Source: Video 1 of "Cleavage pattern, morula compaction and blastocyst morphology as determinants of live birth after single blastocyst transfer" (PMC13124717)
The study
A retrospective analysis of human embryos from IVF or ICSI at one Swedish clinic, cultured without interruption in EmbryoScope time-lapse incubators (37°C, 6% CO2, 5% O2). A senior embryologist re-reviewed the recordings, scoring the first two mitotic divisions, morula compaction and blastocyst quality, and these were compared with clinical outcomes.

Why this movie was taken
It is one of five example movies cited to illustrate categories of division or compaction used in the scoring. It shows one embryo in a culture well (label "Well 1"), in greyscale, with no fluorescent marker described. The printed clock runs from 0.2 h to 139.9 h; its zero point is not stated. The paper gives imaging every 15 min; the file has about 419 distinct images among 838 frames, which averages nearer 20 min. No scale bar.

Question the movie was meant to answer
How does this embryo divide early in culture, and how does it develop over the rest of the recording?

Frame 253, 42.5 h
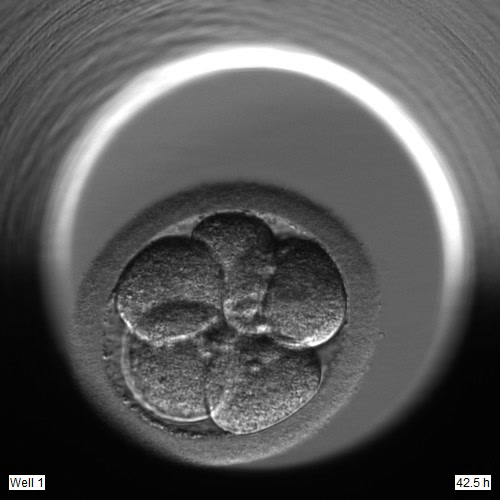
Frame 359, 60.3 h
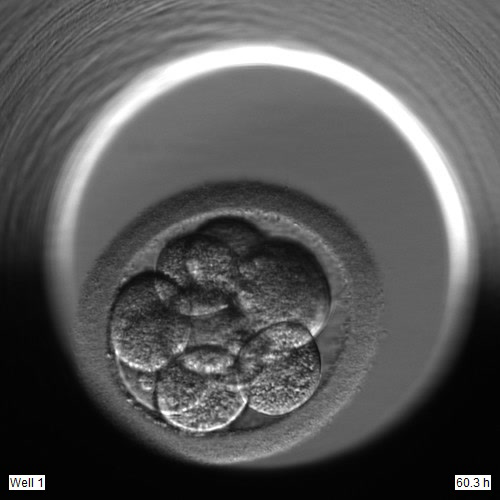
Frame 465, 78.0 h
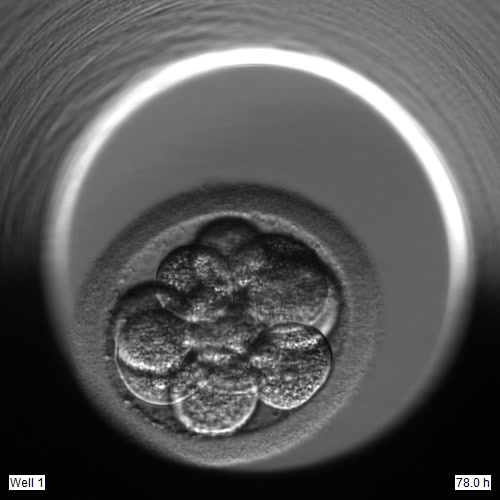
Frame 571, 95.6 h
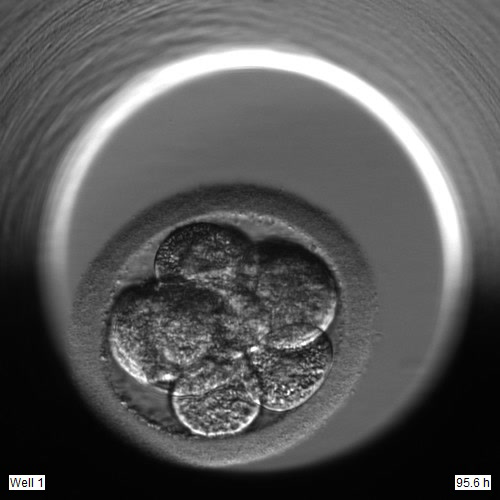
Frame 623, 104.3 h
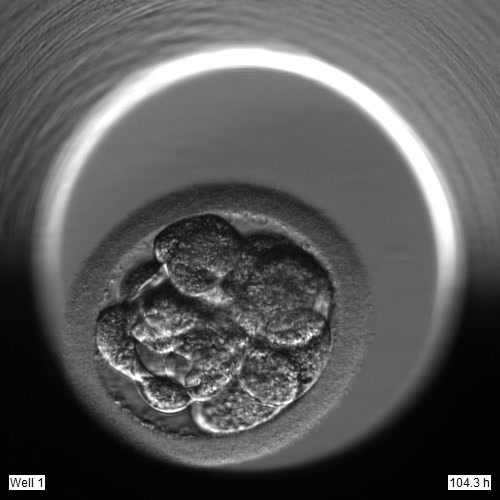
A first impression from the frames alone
Compaction and exclusion seem to follow which two-cell blastomere a cell came from. Frames and notes: the compacting mass forms where the smaller, evenly dividing two-cell blastomere's daughters lay. The two round granular cells and the large smooth cell, each followed back to a different three-way product, stay outside it and round up separately at about 137.9 h. Inference: the blastocyst may be built mostly from one two-cell blastomere, which would make the exclusion a lineage-wide removal rather than cell-by-cell sorting. Established: multipolar divisions usually missegregate chromosomes. The descendants of the middle product are the weak link, because they overlap the mass between about 84 and 95 h.

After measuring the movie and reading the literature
Cells from three-way split stay outside blastocyst
In one human IVF embryo, one of the first two cells split abnormally into three, and the offspring of two of those three stayed outside the ball of cells that became the blastocyst, while the fate of the third could not be settled from a single image plane.

What could not be tested comes first. This is one embryo in one focal plane, without labels or karyotypes, and no other movie shows the same division. Clonal origin, chromosome state and mechanism therefore remain open.

The embryo divides normally once. At the second cleavage its larger, right-hand cell splits into three by 42.2 h and the left cell into two one image later. The supplement captions S1 as one to three and S2 as two to five, so this file fits S2; Video2 and Video4 match in every sampled frame.

Two of the three products can be followed. The bottom one divides at about 56 h into two cells that become coarsely granular and stay outside the mass until it cavitates. The first reader's note needs correcting: these two are sisters. The right product also stays outside and probably divides along the viewing axis at about 60 h. So 3 of 3 visible cells from 2 of 3 products are outside. The third product divides at the same time as the left cells, and its descendants overlap theirs later. Its outlines seem to persist and merge into an outer cap, but none of its cells was tracked without a break.

The mass forms at about 88-92 h where the left cell's descendants lay, and cavitates alone. It holds 37-44% of fitted later volume, against 36% for the left cell; adding the whole middle product would give about half. That check is weak. The same undivided right cell measures 31% apart at two times, the total falls by 18-30%, and the cap is smaller than the middle product. Template tracks of the granular cells also slipped. At 137.9 h a collapse shows a complete shell apart from large granular bodies, whose identities are inferred from position.

Exclusion thus follows lineage for the cells that could be followed. Removal of a lineage cannot be told from independent failure of each of its cells, or from position, and the larger cell's possible multinucleation is a further rival. Video5 excludes cells without a three-way split.

The idea is already current. The source says normal cells continue and abnormal ones arrest after such a division, and suggests that presumably aneuploid cells are excluded. PMC10772106 agrees. PMC5575028 followed cells from abnormal mitoses to exclusion and karyotyped excluded cells. What is left as new is one example in which the affected cell is the larger half. It is a useful illustration of a known principle.

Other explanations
(a) Cell-by-cell failure of individually defective cells sharing one origin: same picture, not distinguishable here; the likelier mechanism if the pattern is real (about 0.7), untested. (b) Mixed origin, a minority M descendant inside: about 0.4; for it, cap 2.9-3.9e5 against M 4.8e5 px3 and overlap at 489-527; against it, the persisting M outline and, weakly, mass volume. (c) Position alone, left cells compacting because they touch each other: about 0.2; clone and position are confounded in 1 embryo, and Video5 excludes cells without a three-way split. (d) Large size or existing multinucleation of R0, with the three-way split a symptom: several pale patches in R0 against one nucleus-like outline in L at frame 235; nuclei not resolved, cannot be excluded. (e) Splice or focus artefact: about 0.03; no repeated images, continuous motion.

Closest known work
Nearest opened: PMC5575028 (passages). Human embryos, time-lapse plus single-cell karyomapping; tripolar mitoses give clones with genome loss; some cells from abnormal later cleavages were followed, failed to join at compaction and stayed outside the blastocyst; an event after the first division is said to affect only part of the embryo. Same: rule and partly tracking, with genetics that this movie lacks. What is left as new: one example with the event at the second cleavage, in the larger cell (about 64% of fitted two-cell volume), with 2 of 3 products followed to exclusion.
PMC10772106 (opened, passages): states that after DUC2-5 affected blastomeres generally arrest and unaffected ones form the blastocyst; all anomalously cleaved embryos were partially compacted. Cohort level, no lineage seen in passages read.
Not opened, search results only: PMC5132229 (direct unequal cleavage cohort); PMC11151110 (bigger two-cell blastomere divides first, unequal lineage contribution; here the bigger cell's followed descendants are the ones left out); PMC7539487 and PMC10310642 (expelled debris).

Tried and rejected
Template tracking of Ba and Bb slipped; those cells rest on inspection of frames. High correlation as proof of identity rejected (empty medium 0.995). Volume as an independent proof rejected: 31% disagreement for the same undivided R and an 18-30% fall in total. Granular cells as representatives of different products rejected: they are sisters. Lineage-wide removal rather than sorting rejected as untestable here. Video2 and Video4 not counted as two controls. An enlarged view of frames 513-543 and 337-349 was not obtained because the call limit was reached, so no check was added for this resubmission.

